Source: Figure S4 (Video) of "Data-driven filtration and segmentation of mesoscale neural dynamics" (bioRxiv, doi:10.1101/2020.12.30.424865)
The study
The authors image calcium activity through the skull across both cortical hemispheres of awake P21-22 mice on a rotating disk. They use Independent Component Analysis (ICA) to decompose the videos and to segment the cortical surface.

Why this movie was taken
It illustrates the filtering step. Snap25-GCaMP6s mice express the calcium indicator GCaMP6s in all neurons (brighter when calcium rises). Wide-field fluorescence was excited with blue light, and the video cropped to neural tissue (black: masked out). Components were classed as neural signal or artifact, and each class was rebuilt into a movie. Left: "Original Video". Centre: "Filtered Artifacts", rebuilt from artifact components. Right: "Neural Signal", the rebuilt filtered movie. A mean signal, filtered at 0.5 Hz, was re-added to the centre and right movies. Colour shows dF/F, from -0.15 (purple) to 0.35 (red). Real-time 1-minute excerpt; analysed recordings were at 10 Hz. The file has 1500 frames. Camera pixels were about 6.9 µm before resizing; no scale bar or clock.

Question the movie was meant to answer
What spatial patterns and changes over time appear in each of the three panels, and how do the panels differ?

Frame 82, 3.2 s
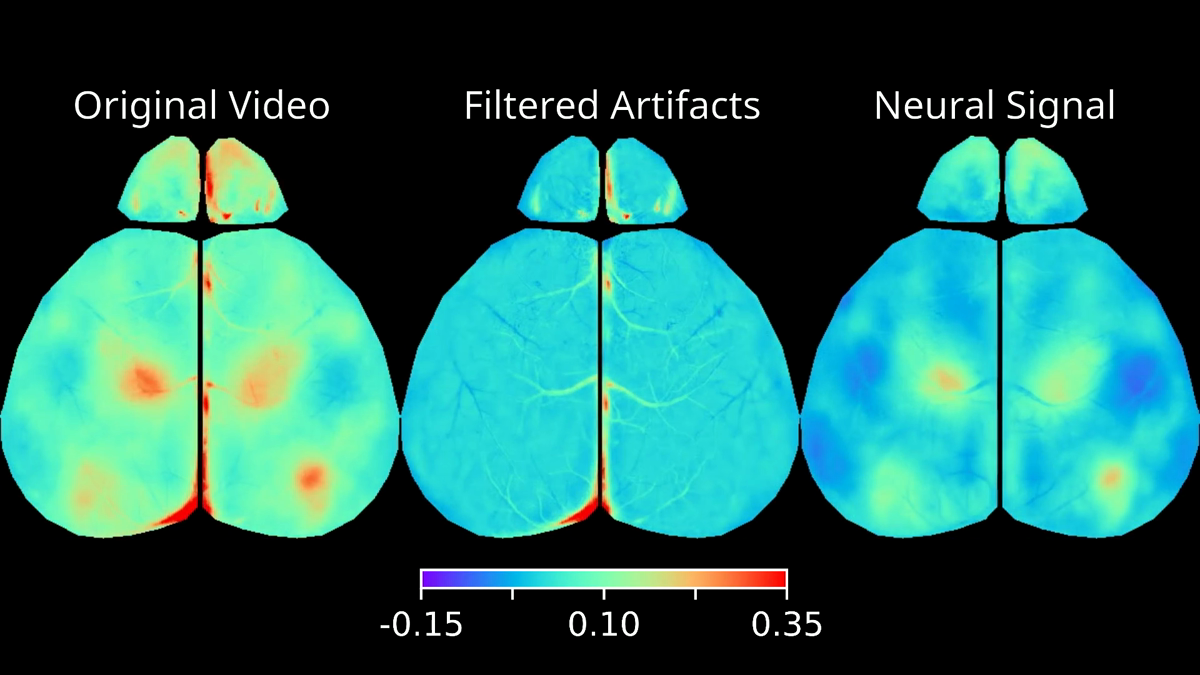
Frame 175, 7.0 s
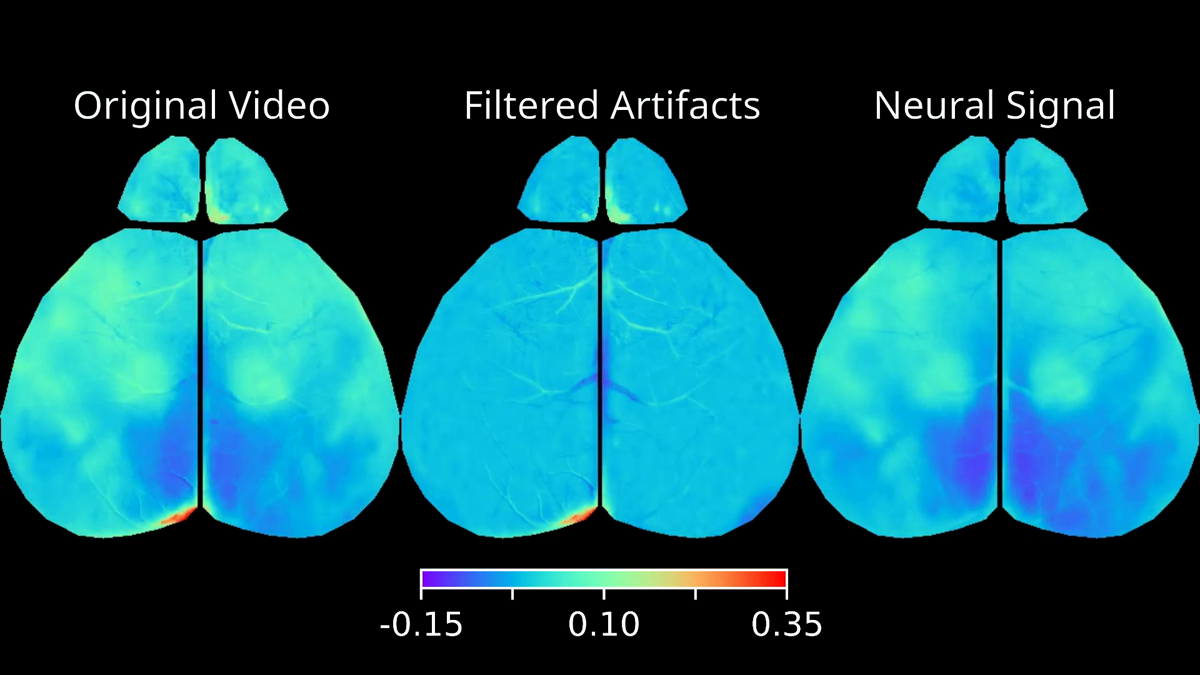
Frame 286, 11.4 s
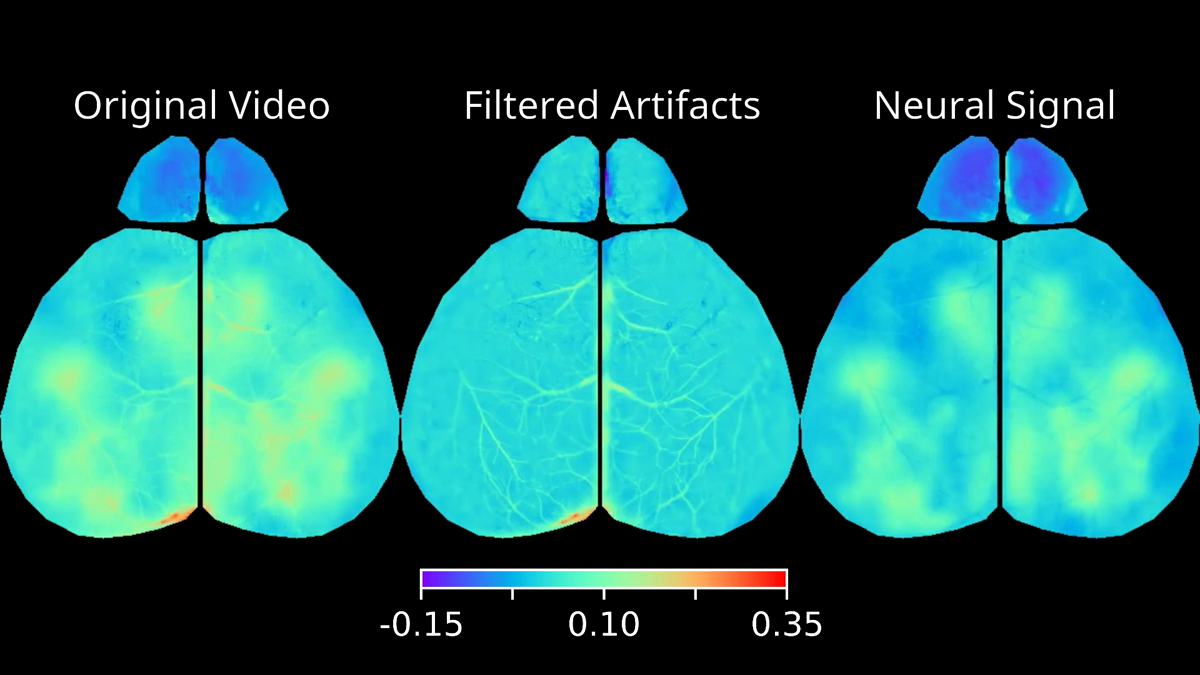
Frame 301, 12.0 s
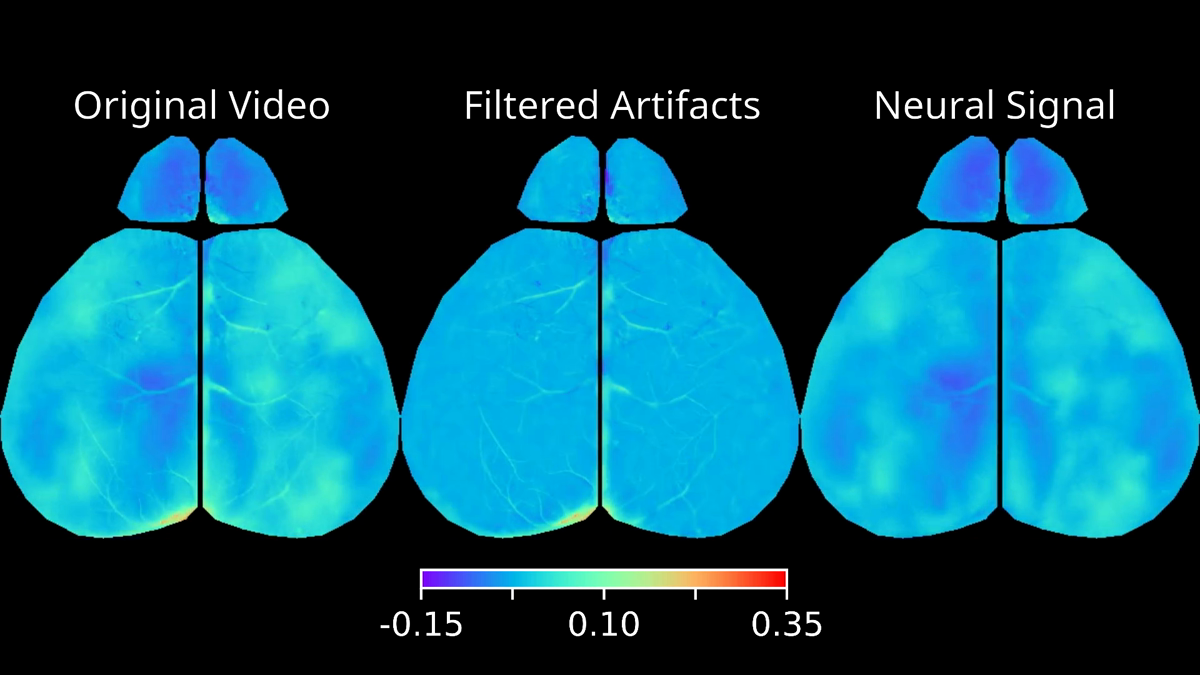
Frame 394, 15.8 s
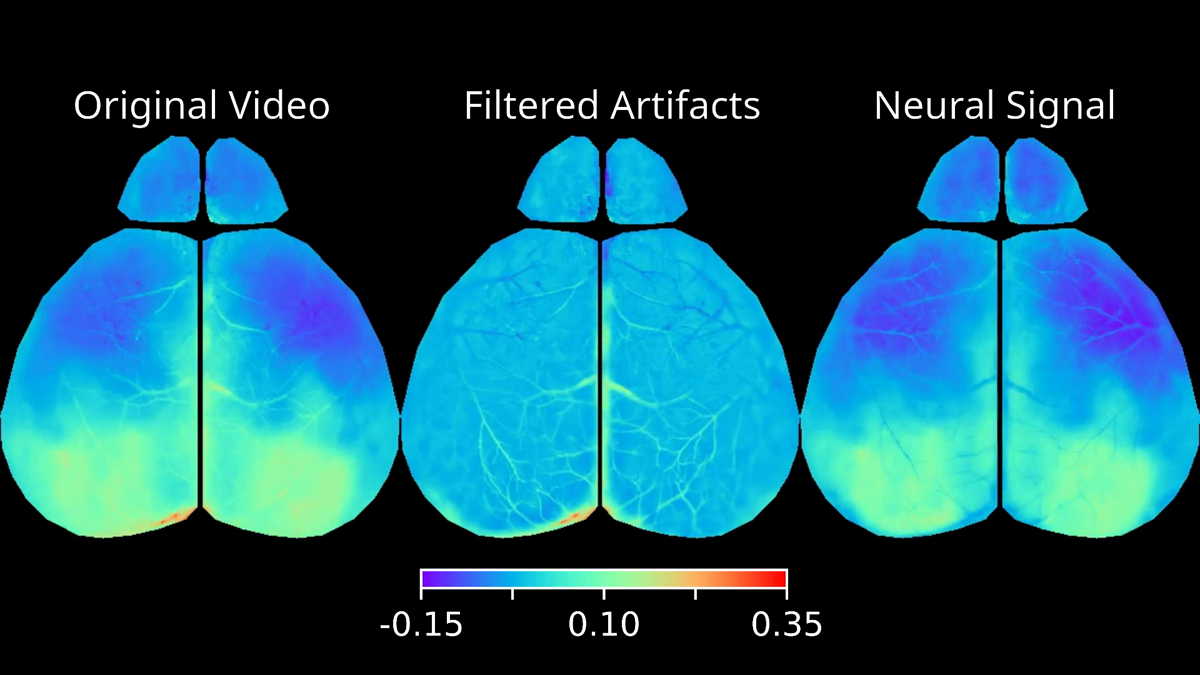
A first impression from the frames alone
Both bouts start with the same hemisphere leading, then the other overtakes. Seen: at 3.2-3.4 s the medial-parietal focus in one hemisphere (shown on the left) is the more intense and compact; by 5.1 s its partner is larger. At 35.0 s the same hemisphere leads again, and by 36.0 s the partner again has the larger strong domain. The visual foci do not repeat a side order: one side is stronger at 3.2 s, the other at 5.1 s, and they are nearly equal at 36.0 s. The handoff is therefore not simply a fixed brightness or illumination difference. Inference: the animal may start each bout with the same limb sequence or posture, perhaps biased by the curved path on a disk, or one somatosensory area may recruit the other through the callosum. The notes record dominance trading but not that the parietal order repeats. Two bouts are too few to exclude chance.

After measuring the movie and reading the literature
Left brighter early in both; handover once
In both of two large bursts of activity in one mouse's brain, a small spot on the left of the picture was brighter than its right partner during the main rise, but the left did not reliably start first, and a clear later switch to the right was seen in only one burst.

What is missing comes first. There is no limb or disk record, and only two bouts in one mouse can be measured. The full claimed order, left starting and right then overtaking, was met in 0 of 2 bouts.

In large bouts both medial-parietal patches brighten, as do visual areas, while lateral patches darken. The authors label this region somatosensory core, and their later paper ties the same pattern to locomotion using behavioural video. That these bouts are locomotion is inferred.

I converted colours to dF/F and compared matched patches. During the main rise the image-left patch is brighter in 2 of 2 bouts (+0.023 and +0.049) and more compact. This is probably more than background: no quiet window matched bout 2 after the quiet mean was removed, 8.5% reached bout 1, and none of 470 circular shifts of the trace gave both leads. That speaks against pure chance, though the windows were chosen after seeing the data. The lead is local. With a 35-pixel radius it falls to +0.006 in bout 1, so a compact left focus facing a broader right patch could produce much of it.

Starting first is a different matter. Best lags in four rises are -0.03, -0.01, -0.01 and +0.10 s, with samples every 0.12 s. Only the second step of bout 2 favours the left. The right is slightly higher just before the main rise in both bouts, but 22% and 4.5% of quiet windows reach that excess, so I do not claim the right starts either.

The handover occurs in 1 of 2 bouts. In bout 1 the sides tie at 5.0-5.8 s and the left wins again. The right's larger area at 5.1 s was already present at 2.4 s; intensity and area had been compared at different times. In bout 2 the right is brighter at 37.1-37.9 s, later than claimed, and 8% of quiet windows are as extreme.

Over the movie, left exceeds right at 8 of 18 peaks, and at 6 of the 8 largest (p = 0.29). By eye, Fig. 1b shows a further bout that is right-brighter, then left-brighter. The second movie has no complete bout.

The best account is joint recruitment of both sides plus a fluctuating side difference, with a left-brighter core that is probably real in this recording and unexplained. Bilateral activity with a smaller unilateral part is known, and a locomotion study states that it did not examine left-right differences. Limb order, posture and callosal relay are untested here.

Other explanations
(a) Compact L focus against broader R patch (anatomy, expression, optics or ROI placement), giving a small-ROI L excess whenever both are strongly driven. For: the excess shrinks as the ROI grows (+0.036, +0.023, +0.006 in bout 1), and the shape difference is present early in both bouts. Against: shape reverses later (half-maximum area L 3390, R 2276 at 5.9 s; L 3773, R 2556 at 37.7 s), and R is brighter at 37.1-37.9 s. About 20%.

(b) True limb-order or posture bias at bout start. For: L-brighter main rise 2 of 2, and 4-5 s of Fig. 1b by eye. Against: no consistent time lead, handover 1 of 2, R-brighter at 2-3 s of Fig. 1b; no behaviour data. About 14%.

(c) Relay from L to R through the callosum. Only 1 of 4 rises gives L ahead, by 0.10 s, under one sample. A relay faster than 0.12 s cannot be excluded. About 2%.

(d) Haemodynamic, clipping or filter artefact. The artefact panel's L-R stays within -0.002 to +0.009 (20 px), and the effect survives in the unclipped Neural panel. Uncorrected residual haemodynamics cannot be excluded. About 4%.

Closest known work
Nearest: PMC10174627 (passages opened), the published successor by the same group. Same: method, movie type, and somatosensory core, V1 and retrosplenial up with locomotion while barrel and auditory go down. Differs: no lead side or bout-by-bout order in the passages read; it stresses bilateral symmetry. What is left as new is only the L-brighter core in the main rise of 2 of 2 bouts in one mouse.

PMC6510533 (passages opened): ongoing activity largely bilateral, especially S1 and near the midline, with a smaller unilateral part. Differs: mice holding a wheel still, no bout onset.

PMC10120783 (passages opened): widespread activation at locomotion onset, S1 strongest in steady walk; states that left-right activity differences were not investigated.

PMC11269954 (abstract only): human EEG lateralisation by leading leg; a distant analogue.

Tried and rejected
Time lead: best lags -0.03, -0.01, -0.01 and +0.10 s in four rises, so no consistent leader. Vessel artefact: artefact-panel L-R at most 0.009 (20 px). ROI radius: signs of the main-rise lead are kept at 12, 20 and 35 px, but size falls sharply at 35 px. My own alternative, 'R always starts', is also rejected as unproven: 22% (bout 1) and 4.5% (bout 2) of quiet windows reach that R excess. My earlier statement that bout 2's L lead lies merely at the edge of background is withdrawn: with the quiet mean removed no quiet window matches it. Control pairs: the visual pair has no repeated side order (-0.016, +0.035 in bout 1; -0.010 in bout 2), as the reader said. Not possible: reversal of disk direction, limb video, more bouts, numerical reading of Fig. 1b.

